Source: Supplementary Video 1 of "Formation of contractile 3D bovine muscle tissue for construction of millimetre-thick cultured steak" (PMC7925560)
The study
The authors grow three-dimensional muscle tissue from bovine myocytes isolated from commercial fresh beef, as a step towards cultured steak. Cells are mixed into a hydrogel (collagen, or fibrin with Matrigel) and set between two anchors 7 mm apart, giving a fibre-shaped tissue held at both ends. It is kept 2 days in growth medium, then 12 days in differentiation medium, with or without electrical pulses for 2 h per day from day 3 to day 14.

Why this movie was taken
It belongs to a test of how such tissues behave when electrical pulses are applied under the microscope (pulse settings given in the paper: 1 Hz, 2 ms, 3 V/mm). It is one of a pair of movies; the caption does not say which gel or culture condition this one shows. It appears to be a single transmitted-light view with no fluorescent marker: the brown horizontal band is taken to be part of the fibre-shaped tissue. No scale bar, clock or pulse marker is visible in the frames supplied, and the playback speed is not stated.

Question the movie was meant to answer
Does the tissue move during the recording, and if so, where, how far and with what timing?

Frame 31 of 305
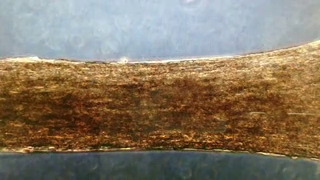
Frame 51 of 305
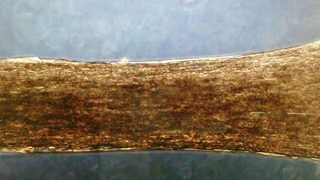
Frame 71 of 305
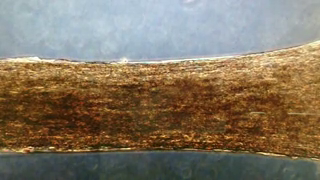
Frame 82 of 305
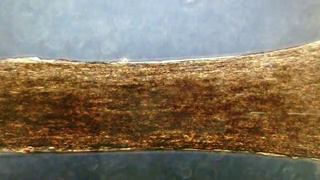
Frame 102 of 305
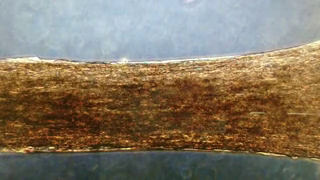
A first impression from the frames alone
Ten brief whole-tissue twitches on one fixed beat, with no visible run-down. Seen: ten reversible movements first appear near frames 25, 53, 84, 114, 145, 173, 204, 235, 263 and 293, with stillness between and a return to the same resting line. The small offset in frames 1-2 fits the tail of an earlier beat on the same schedule. Established: cultured myotubes with working excitation-contraction coupling can twitch once per pulse. Inference: the roughly 29.9-frame spacing matches 1 Hz if playback is about 30 frames per second, so many bovine myotubes probably respond together to each pulse. There is no visible fatigue, staircase gain in force or missed beat. No pulse marker or frame rate is supplied, so pacing is likely but not proven.

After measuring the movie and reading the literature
Lab-grown beef muscle twitches once per second
One strip of muscle grown from beef cells swings and returns ten times at about one beat per second, matching the electrical pulses its paper describes and plots, but the movie is too coarse and short to show whether the muscle weakens.

Pacing cannot be proved from these files: there is no pulse marker, no pulses-off stretch, no change of rate and no myosin block. What the pixels show is one strip twitching.

Ten of ten expected beats are there, about 29.95 displayed frames apart. The narrow left part swings about 5-6 pixels and returns to the same line within 0.1 pixel. Floating debris stays nearly still in the four beats tested, so the tissue moves, not the camera. The swing shrinks towards the flare, and most of the strip shifts about 2 pixels leftward. That suits a strip held near the flare and pulled as it shortens, but shortening is inferred, since only part of the strip is in view. Some beat frames blur and brighten, and the flare's image widens by 2-3 pixels, so tilting or out-of-plane movement may be part of it.

The source paper already answers the movie's question. Its legend says this is fibrin-Matrigel tissue cultured with stimulation, contracting under 1 Hz pulses, and Fig. 2b plots one 16-19 micrometre peak per second. At 30 frames per second the beat is 1 Hz. The collagen strip in Video 2 also shows ten beats at that spacing, at roughly a tenth of the pixel amplitude; seven stand on a quiet background and three on a noisy one. One twitch per pulse is the best reading, at about 95%.

The added claim of no fatigue and no staircase is much weaker. Images change mainly every third frame, so each twitch is caught in two to four pictures. Peak heights show no significant trend, but the interval runs from a 25% fall to a 15% rise, and an injected 20% decline was found in only 56% of trials. A model with equal twitches fits to 0.2 pixel, yet unequal twitches fit significantly better (p 0.0005). Those fitted sizes have no trend and do not follow the raw peaks, so the model itself may be at fault. Equal beats are thus neither shown nor excluded. Displacement is not force, and how many myotubes respond is untested.

Steady following is also expected. Mouse C2C12 myotubes followed 1 Hz pulses for at least three hours, starting and stopping with the generator, and human 3D muscle shows paced twitches that a myosin blocker abolishes. The finding is real, ordinary and in print. Peak heights in this movie should not be compared beat by beat.

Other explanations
Spontaneous regular contraction: about 3%. Not excluded by pixels; against it, the period matches the stated 1 Hz in two strips.
Passive or electrode-driven motion: about 2%. Not directly tested; against it, debris is nearly still, and under the same test only 33% of stimulated-culture collagen tissues and none of the unstimulated ones contracted (N = 6 each).
Camera or stage shake, or looped playback: under 1%; static background and differently sampled beats.
Focus or exposure change alone: under 1%; blur and brightening do occur, but edges shift 5-6 px while debris does not. Out-of-plane motion as an added component is likely and unmeasured.
Real beat-to-beat variation in size: open (about 30%, inference); the F test favours it, but only 2-4 images per beat support the fit.

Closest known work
PMC7925560 (source, opened): same experiment, plotted in Fig. 2b; nothing is left as new in the beat itself.
PMC3534077 (opened passages): nearest outside paper. C2C12 myotubes followed 1 Hz pulses, stopped and started with the generator, and kept contractile activity constant for at least 3 h by Keyence motion analyser. Same: 1 Hz following without decline. Differs: mouse cells in 2D, with the on/off control and duration missing here. What remains is only the same behaviour in a bovine 3D strip, already in the source.
PMC11464147 (opened passages): human 3D muscle, 1 Hz twitch, fatigue by 10 min of tetanic stimuli.
PMC8516940 (opened passages): human 3D muscle, twitches blocked by blebbistatin.
PMC12462954 (opened passages): contractile bovine 3D rings; no paced twitch trace in what was read.
PMC10996461 (opened passages): bovine stem-cell muscle; cites the source.

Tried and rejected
Whole-frame correlation gave mixed shifts because the static background dominates; edge tracking replaced it. My earlier reading that sampling phase explains most peak differences is withdrawn: the nested test rejects a shared size (p 0.0005), though that model is crude (33 samples, a few times and values set by hand from the plateaus). Matching Fig. 2b to a stretch of the movie by eye gave no clear match. Irregular steps after frame 210 in Video 2 look like a faster rhythm, but appear in the empty background too and the 30-frame beat continues.

